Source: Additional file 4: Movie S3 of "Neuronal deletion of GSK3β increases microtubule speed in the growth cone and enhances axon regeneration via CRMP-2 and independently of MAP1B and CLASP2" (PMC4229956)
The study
The authors ask how the kinase GSK3β and the microtubule-interacting proteins it phosphorylates act on microtubules in growth cones and on axon regrowth after injury. They use rat and mouse dorsal root ganglion (DRG) sensory neurons in culture, and spinal cord injury in animals.

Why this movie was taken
It compares neurons from mice with different GSK3β gene dosage. Left panel, labelled WT: a wild-type DRG neuron. Right panel, labelled (+/–): a DRG neuron from a GSK3β heterozygous knockout mouse (one copy of the gene missing). Neurons come from adult mice without prior nerve injury and were cultured on poly-L-lysine and laminin. Both express EB3-GFP (green), a truncated EB3 that accumulates at the tips of growing microtubules, seen as moving comets. The region of interest is the growth cone at the end of the neurite. Spinning disk confocal at 37°C, one frame every 2 s, 100 frames, 200 s in total. Scale bar 5 µm. No clock is printed.

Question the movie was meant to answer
How do growing microtubule ends behave in the growth cone, and does this differ between the two genotypes?

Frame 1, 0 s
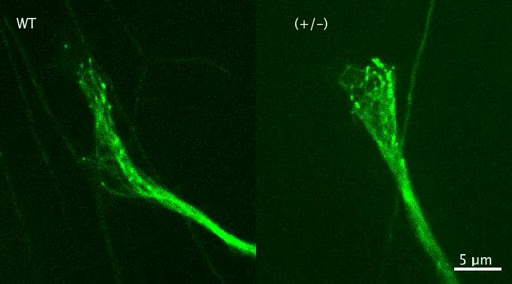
Each panel shows the end of a regenerating adult sensory axon, where microtubules leave the tight bundle of the shaft and spread into the growth cone. Axonal microtubules mostly point their plus ends toward the tip. EB3 binds the newly added tubulin at a growing plus end and is lost as that tubulin matures, so a comet marks a microtubule that is polymerising, while paused or shrinking ends go dark. Extension depends on these ends pushing forward against actin, which flows rearward in the periphery. In other work, GSK3β phosphorylates proteins such as CRMP2, MAP1B, APC and CLASP, often loosening their hold on microtubules; losing one gene copy tests whether a modest drop in kinase changes how the ends grow.

Both cones already hold many growing ends. The wild-type cone is slender, with EB3 spots scattered toward its tip and a few microtubules splaying from the shaft at the bend. The heterozygous cone fans out, with bright, elongated EB3 signals crowding its front and one flank, some following curved paths, while a faintly outlined lobe holds few. Diffuse EB3 and overlapping ends probably fill the thick shafts. With one cell per genotype and no motion yet, these differences could be simple cell-to-cell variation.

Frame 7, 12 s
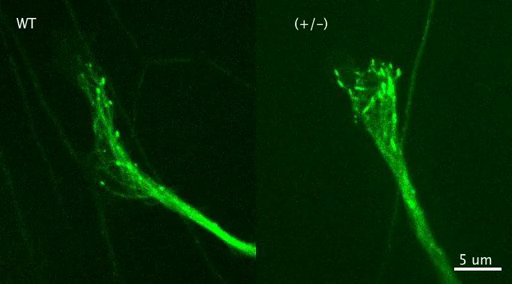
Growing microtubules now invade the heterozygous cone's nearly empty lobe. EB3 comets leave the flank at about 4 s, and by 12 s the leading one has moved outward roughly 1.5 to 2 µm, about 0.2 µm/s, fast beside the median of 0.11 µm/s measured in other mouse DRG growth cones (PMC6056669). Followers trail along a similar line, so they may be using the same track, perhaps an older microtubule or an actin bundle. At the front the ends fan apart, and elongated comets lie across the cone or obliquely, showing that several microtubules bend away from the axon axis, probably deflected by the actin-rich edge.

In the wild-type cone, comets keep running within the narrow bundle, but their leading limit hardly changes. The isolated distal spot is lost within 4 s, probably as that end stops growing or leaves focus. The spot ending the curved microtubule at the bend stays in place; polymerisation balanced by rearward transport could explain this, as could EB3 on a stalled end. Neither cone clearly advances, so this is microtubule exploration, not yet extension.

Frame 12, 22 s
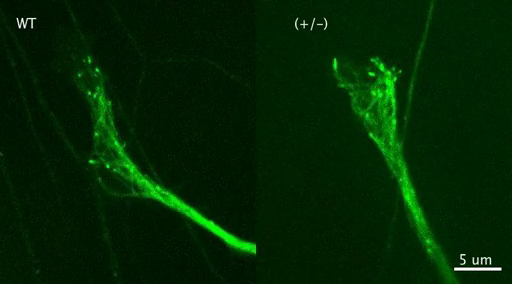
Growth is now splitting into ends that reach new territory and ends that stop at the margin. In the heterozygous cone, the lobe's leading comet pushes on about 1 µm but slows to roughly 0.1 µm/s, while its follower merges with it into one elongated signal. The slowing could reflect actin resistance or rearward flow carrying the polymer back. A second microtubule grows sideways to the flank at about 0.2 µm/s, and its EB3 fades there by 22 s, suggesting that it paused or began to shrink. The front stays at the same limit.

In the wild-type cone, a new microtubule grows sideways out of the bundle at the bend, at 0.2 to 0.3 µm/s. Sideways growth is therefore not unique to the heterozygote. Next to it, the stationary end loses its EB3 while its curved microtubule remains visible, favouring a stalled end over balanced growth. Wild-type tip comets gain less than 1 µm, then hold.

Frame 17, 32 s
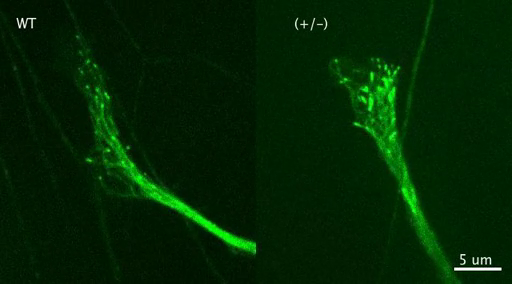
The wild-type cone now sends microtubules beyond their earlier limit: from about 26 s, tip comets run forward nearly in file, and the forward limit gains roughly 2 µm by 32 s. Most of that gain comes in two steps between 28 and 32 s, at 0.4 to 0.5 µm/s, unusually fast for one end, so a second end appearing ahead may contribute. The stalling at the margin was therefore temporary, and these ends may share a path through the actin-rich edge.

In the heterozygous cone, forward reach stays fixed while ends explore sideways. The lobe's leading comet stops and mostly loses its EB3 by 30 s, leaving a faint filament and loop, so that end probably paused. The flank end that had gone dark at 22 s regains EB3 at the same place from 24 s, which favours a pause over shrinkage there too. A microtubule growing from the front toward the lobe at roughly 0.25 µm/s goes dark by 32 s. Nearer the neck, another grows obliquely out of the flank by about 2 µm, its EB3 cap lengthening. Bright, misaligned comets now crowd the interior, perhaps on bent or looped microtubules; their direction is unclear.

At the wild-type bend, the sideways end has nearly stopped but keeps EB3, so it may still be adding tubulin against rearward flow.

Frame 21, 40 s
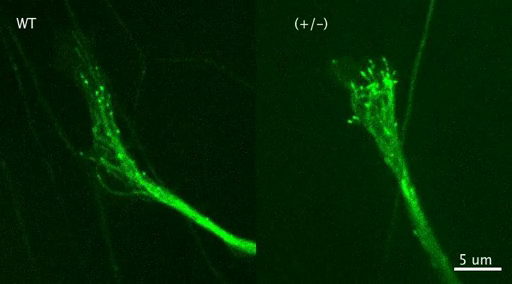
The heterozygous cone now delivers a wave of growing microtubules to its front. The bright interior comets resolve into forward growth: between 34 and 40 s, elongated ends fan outward at roughly 0.2 to 0.3 µm/s, and some shorten near the margin. The front still gains no ground, consistent with resistance or rearward flow at the actin-rich edge. Some signals remain crosswise, so the array is not simply parallel. A second end follows the slow leader along the neck-side flank, while the lobe nearly empties: an EB3 spot stays at its tip without advancing, dimmer at 40 s but still present, and the filament behind it fades, perhaps by depolymerisation or leaving focus.

In the wild-type cone, the lead end slows, gaining only about half a micron more by 36 s, then stalls and loses EB3 by 40 s. Faint filaments remain, suggesting pause more than immediate collapse. New comets follow behind. At the bend, the sideways end creeps outward about 1 µm. The neighbouring curved microtubule regains EB3, then dims without advancing, so its stall allows brief attempts at regrowth.

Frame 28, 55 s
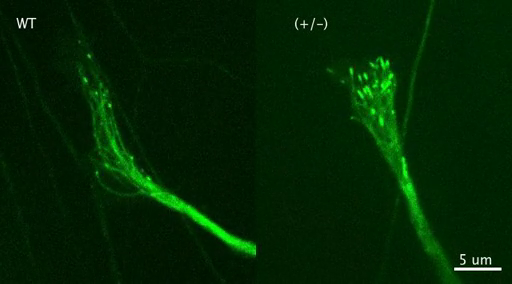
In the heterozygous cone, one wave of microtubule growth ends and a better-aligned one replaces it. The ends that fanned to the front lose EB3 between 44 and 48 s, probably by pausing or catastrophe at the actin-rich edge. On the lobe side, a row of elongated comets then runs nearly parallel toward the front at about 0.15 µm/s, while more enter from the neck. By 55 s most signals point forward, so the crosswise disorder was transient. Ends on the side opposite the lobe regain about 1 µm, but only back to the front's earlier limit.

The lobe's tip spot goes dark after 44 s. A separate end grows into the lobe from about 48 s, then slows and dims. The neck-side flank ends also lose EB3, and the remaining tip lies slightly inward, consistent with shortening or rearward transport.

The brightest wild-type tip comet creeps forward a little over 1 µm at 0.1 µm/s. From 48 s a fainter end reappears about 2 µm ahead of it, near the limit reached at 32 to 38 s, and holds there, so that path is still in use. At the bend, the sideways end goes dark, while its curved neighbour regains EB3 with little advance, another brief regrowth attempt.

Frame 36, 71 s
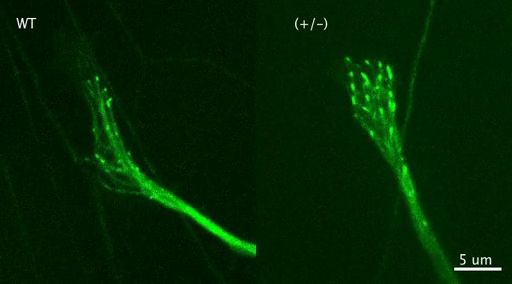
The heterozygous cone keeps feeding growing microtubules forward, now in orderly files. By 69 to 71 s, comets follow one another along both margins about 1 to 1.5 µm apart, so successive ends probably share tracks, perhaps older microtubules or actin bundles. The lead end on the lobe side moves outward at roughly 0.15 µm/s, but the front as a whole gains no ground: ends reaching it seem to be replaced rather than extending the cone. The lobe loses its last comets by about 63 s. On the neck-side flank, a comet creeps only about 1 µm in 14 s. Crosswise EB3 returns briefly mid-cone around 61 to 65 s, so alignment still fluctuates.

In the wild-type cone, growth withdraws from the far tip. Distal EB3, including the faint leading end, is gone by 71 s, leaving the front comets about 2.5 µm behind the bright leader of 55 s and about 4 µm behind the faint one, consistent with pausing or catastrophe. Meanwhile, several ends splay sideways at the bend, the outermost barely advancing. Without the wild-type shaft extending, growth has shifted its site.

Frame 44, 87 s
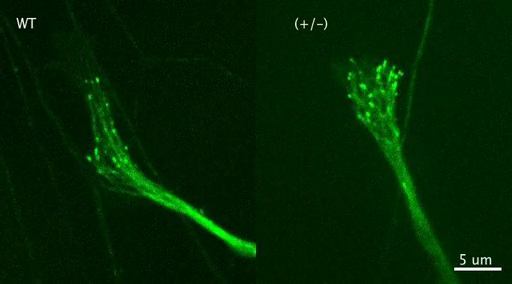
The heterozygous cone loses its orderly files as growing ends split between its two margins. On the lobe side, one microtubule turns outward and grows about 1 to 1.5 µm into the lobe at roughly 0.2 µm/s by 79 s. Its EB3 then fades, leaving a faint filament at 85 s, so this fresh invasion probably paused too. At the opposite margin, an end bends outward and creeps on at about 0.15 µm/s, while bright comets bunch behind the front there by 85 to 87 s. Farther back on that margin, an EB3 signal runs about 1 µm rearward, toward the neck, between 83 and 87 s. It may be an end that turned back, or a microtubule carried by rearward flow. Crosswise EB3 returns mid-cone, probably from ends deflected between tracks. The neck-side flank comet keeps advancing, about 2 µm in 16 s. The front still gains no ground, so continued polymerisation is not yet producing extension.

In the wild-type cone, the tip comets hold near their 71 s position, so the retreat has stopped. At the bend, the outermost sideways end goes dark, then another end grows outward about 1 µm by 87 s, again renewing this site by replacement.

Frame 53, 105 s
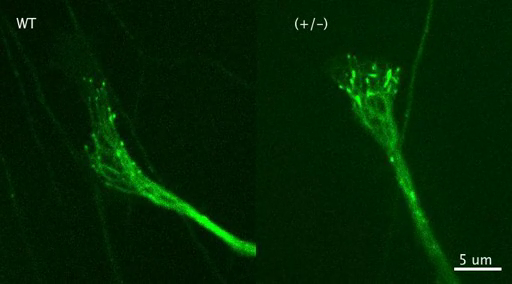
The heterozygous cone empties its rear of growing ends while new ones approach through the axon. Most comets have moved into the front third by 105 s, exposing a faint looped microtubule array behind them. Crosswise EB3 held a nearly fixed row mid-cone from 97 to 101 s, close to where these loops appear. That strengthens my earlier guess that crosswise signals sit on bent or looped microtubules. The rearward-running EB3 on the margin opposite the lobe stops near the neck at about 89 s, stays until 97 s and then dims. Such reversals are the exception here: one shaft comet travels about 3 µm tipward at roughly 0.17 µm/s, reaching the neck with others behind it, as expected for plus-end-out microtubules; in other adult DRG neurites about 98% grow this way (PMC12876149). On the lobe-side flank, a nearly stationary end grows outward about 1 µm after 99 s, so a stalled end may resume, unless another replaced it. The front shifts by only about half a micron, too little to call extension.

In the wild-type cone, the tip still gains no ground, though comets keep advancing along the bundle. At the bend, the outermost EB3 shifts tipward about 1 µm near 97 to 101 s, then holds, with curved filaments trailing behind.

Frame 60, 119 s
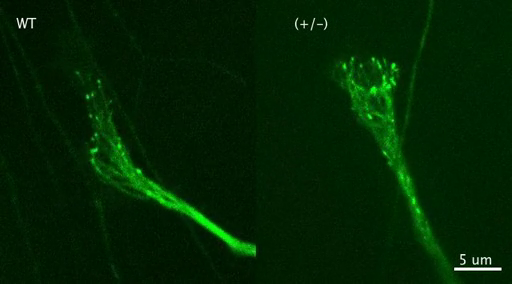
The heterozygous cone sorts its growing ends into two zones: a row fanned across the front and a crosswise band mid-cone. Between 107 and 119 s, forward comets reach the margin and spread along it, leaving few between the two zones; the front again gains no clear ground. The crosswise band stays at the distal edge of the looped microtubules, curving with it by 117 s. Because EB3 normally leaves aging lattice within seconds, its persistence suggests repeated growth along the same bent path rather than one marked end. Transverse actin arcs, known to corral microtubules in other cones, might hold these loops. From the neck, an end moves tipward about 1 µm between 113 and 119 s, roughly 0.17 µm/s, and new EB3 spots appear in the emptied rear at 119 s.

In the wild-type cone, one tip end creeps about 1 µm past its companions at under 0.1 µm/s. At the bend, the outermost EB3 is lost while signal strengthens slightly inward on the curved filaments, again consistent with replacement, or with rearward displacement.

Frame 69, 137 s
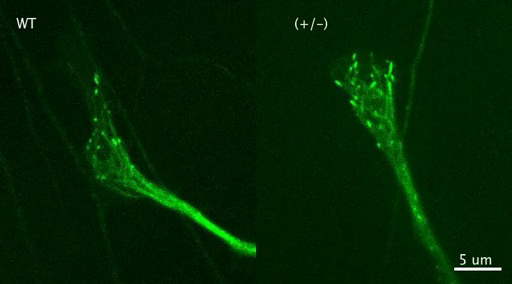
The heterozygous cone releases its crosswise band into forward growth. Between 121 and 125 s the band breaks into elongated comets, many pointing tipward; by 137 s long EB3 signals line the margin opposite the lobe. This weakens my picture of loops trapping ends on one path: at least some escape, perhaps as arcs loosen or ends find straighter tracks. The front gains about half a micron at most. At the lobe's edge, EB3 holds nearly still from 129 to 137 s, suggesting slow growth against rearward flow. The comet group from the neck enters the emptied rear at roughly 0.25 µm/s, leaving fewer in the shaft, so supply from the axon comes in bursts.

In the wild-type cone, the leading end pioneers about 2 µm at 0.15 µm/s, stalls near 131 s and loses EB3 by 137 s, leaving at most a faint trace. Its companions gather into a short file behind, gaining less than 1 µm. At the bend, EB3 reappears lower on the curved filaments from about 125 s without clear advance.

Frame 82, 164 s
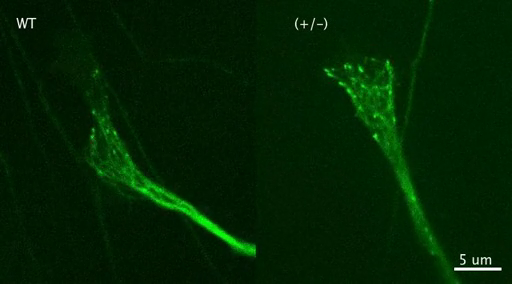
[164 s] The heterozygous cone shifts its microtubule growth sideways and at last holds its lobe. After 145 s several ends turn into the lobe together, their leaders advancing about 2 µm at 0.1 to 0.15 µm/s and keeping EB3, where earlier single invaders faded. By 164 s they reach slightly past the lobe's former faint outline, with followers lining that flank. The lobe edge may therefore be spreading, perhaps because grouped microtubules resist rearward flow better. The central front meanwhile loses its longest-reaching ends after 156 s, so the cone widens to one side without advancing. A crosswise EB3 row reappears mid-cone at 160 to 164 s, so the transverse path re-forms after releasing its ends, and the rear empties again.

In the wild-type cone, the tip holds position while its EB3 weakens after 149 s. Ends at the bend turn tipward, gaining about 1 µm as a short file. The shaft bundle nearby now shows separate strands, probably from loosening, although a focus shift could contribute.

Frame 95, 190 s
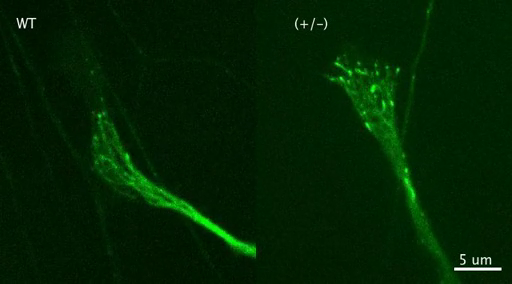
The heterozygous cone turns its crosswise ends forward again, repeating the release seen near 121 s. By 178 to 186 s, the mid-cone row has given way to nearly parallel EB3 comets fanned along the front; some on the margin opposite the lobe bend about 1 µm outward. Between front and lobe, one end grows past its neighbours at roughly 0.2 µm/s until about 176 s, then dims, leaving a faint filament. The lobe's leader also fades near 172 s, but a long comet regains the same limit by 182 to 186 s before weakening. That revises my idea of the lobe being held by stable ends: replacement keeps it occupied. At 190 s a bright hooked signal appears mid-cone, possibly on a looped microtubule, and EB3 builds in the shaft.

The wild-type cone loses most distal EB3 between 168 and 178 s, leaving its main growing ends about 4 µm behind the former tip, probably through pausing or catastrophe, though focus could contribute. A weak EB3 spot reappears at the former tip by 180 s and then holds without advancing, so at least one end remains there. The file from the bend gains about 1.5 µm, then holds, so growth now concentrates on the splayed, curved array there.

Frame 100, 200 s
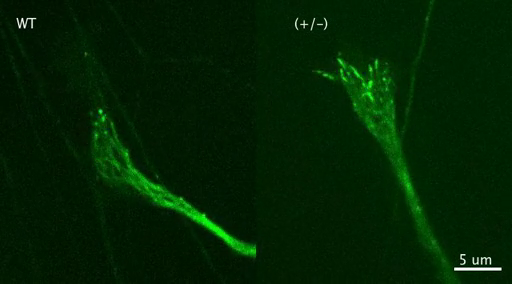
The heterozygous cone pushes a last wave of growing microtubules forward and into its lobe. The hooked signal breaks up within 2 s into separate comets that fan toward the front at about 0.2 µm/s, so it was probably overlapping ends, not one looped microtubule. They become long, mostly forward-pointing signals by 200 s, but the central front gains little. After 192 s, a lobe comet advances about 1.7 µm at 0.2 µm/s with a follower, ending roughly 1 µm beyond the 190 s limit. Meanwhile the rear and shaft lose most distinct comets.

In the wild-type cone, EB3 spots along the outer bend margin gather at the proximal tip cluster, which gains about 0.5 µm. A far-distal spot, barely detectable before, brightens at 194 s about 1.6 µm beyond the weak spot at the former tip. Both are visible at once, so they are separate ends, and the new one then creeps forward about half a micron. It may lie in a neighbouring process; if it belongs to this cone, a few ends still grow near the limit reached at the start.

Over 200 s, the heterozygous cone keeps renewing its peripheral ends, while most wild-type growth recedes toward the bend. Neither clearly extends, and one cell each cannot establish a genotype effect.

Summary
Microtubules leave the axon shaft and probe the growth cone with their growing plus ends, which EB3 marks as comets. Most ends stop or lose EB3 near the margin, probably by pausing, catastrophe or resistance from rearward-flowing actin, and new ends replace them. Nearly all directed growth in the heterozygous cone points tipward; a rare EB3 signal runs back toward the neck at 83 to 89 s.

In the wild-type cone, the tip gains about 2 µm at 26 to 32 s. Growth then recedes in steps by about 71 s and 178 s, leaving the main ends roughly 5 µm behind their initial reach, with only weak spots farther out. Growth concentrates on curved microtubules splayed at the bend.

The heterozygous cone keeps sending waves of ends to its front (34 to 40, 48 to 55, 121 to 125 and 178 to 186 s), alternating with crosswise EB3 mid-cone. Early lobe invasions fade; grouped ones after 145 s return repeatedly, and by 200 s a comet lies beyond the lobe's early outline. The central front gains little, and neither axon clearly extends.

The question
The movie answers partly. It clearly shows how growing ends behave: they run along the axis, turn sideways, stall, go dark and are replaced, in both cones (32 and 87 s). The two cells differ in where growth persists. The heterozygous cone keeps a broad fan of peripheral ends and reaches farther sideways, whereas wild-type distal growth recedes (compare 0, 137 and 200 s).

They also differ modestly in movement. Tracked over 6 s steps, advancing ends move at a median of about 0.11 µm/s in the heterozygote and 0.09 µm/s in wild type, with wide overlap, and nearly stationary stretches are more common in wild type (about 35% against 23%). Both speeds are close to the 0.11 µm/s median of other mouse DRG cones (PMC6056669). Steady, straight runs differ too little to separate the cells, so the gap is partly more stalling in wild type; its dimmer comets and crowded bundle could also bias tracking. With one cell per genotype and differently shaped cones, the movie cannot attribute the differences to GSK3β dosage. In the study's longer movie, another heterozygous cone is slender and advances about 6 µm in 640 s while its wild-type partner holds, so the broad fan is not a constant feature, and 200 s is too short to judge extension.

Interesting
1. Crosswise EB3 forms mid-cone in the heterozygote and then gives way to forward fans (97 to 125 s, 160 to 186 s). Actin arcs might deflect and then release microtubules. Alternatively, Wnt–Dishevelled signalling, which acts partly by inhibiting GSK3β, loops microtubules in other growth cones (PMC1940000), so lower kinase activity could itself favour bending. The cycle is fairly clear; the cause is a guess. Co-imaging actin, with myosin II inhibition, in both genotypes would test it.

2. Heterozygous comets are somewhat longer (median about 0.57 against 0.47 µm; clear at 137 and 200 s). Longer comets could mean faster growth or slower EB3 loss as the lattice matures, but end-to-end overlap and EB3-GFP level could mimic this, and the gap narrows among comets of similar brightness. Confidence is low. Comet length and speed, measured in many cells at matched expression, would separate these.

3. As wild-type distal growth fades, ends persist at the bend and the shaft nearby separates into strands (164 to 200 s). This may be bundle loosening that precedes retraction, branching or a new direction of growth. Confidence in the shift is moderate, and in its meaning low, because focus may contribute. Longer z-stack imaging with a tubulin and a membrane marker would show what follows.

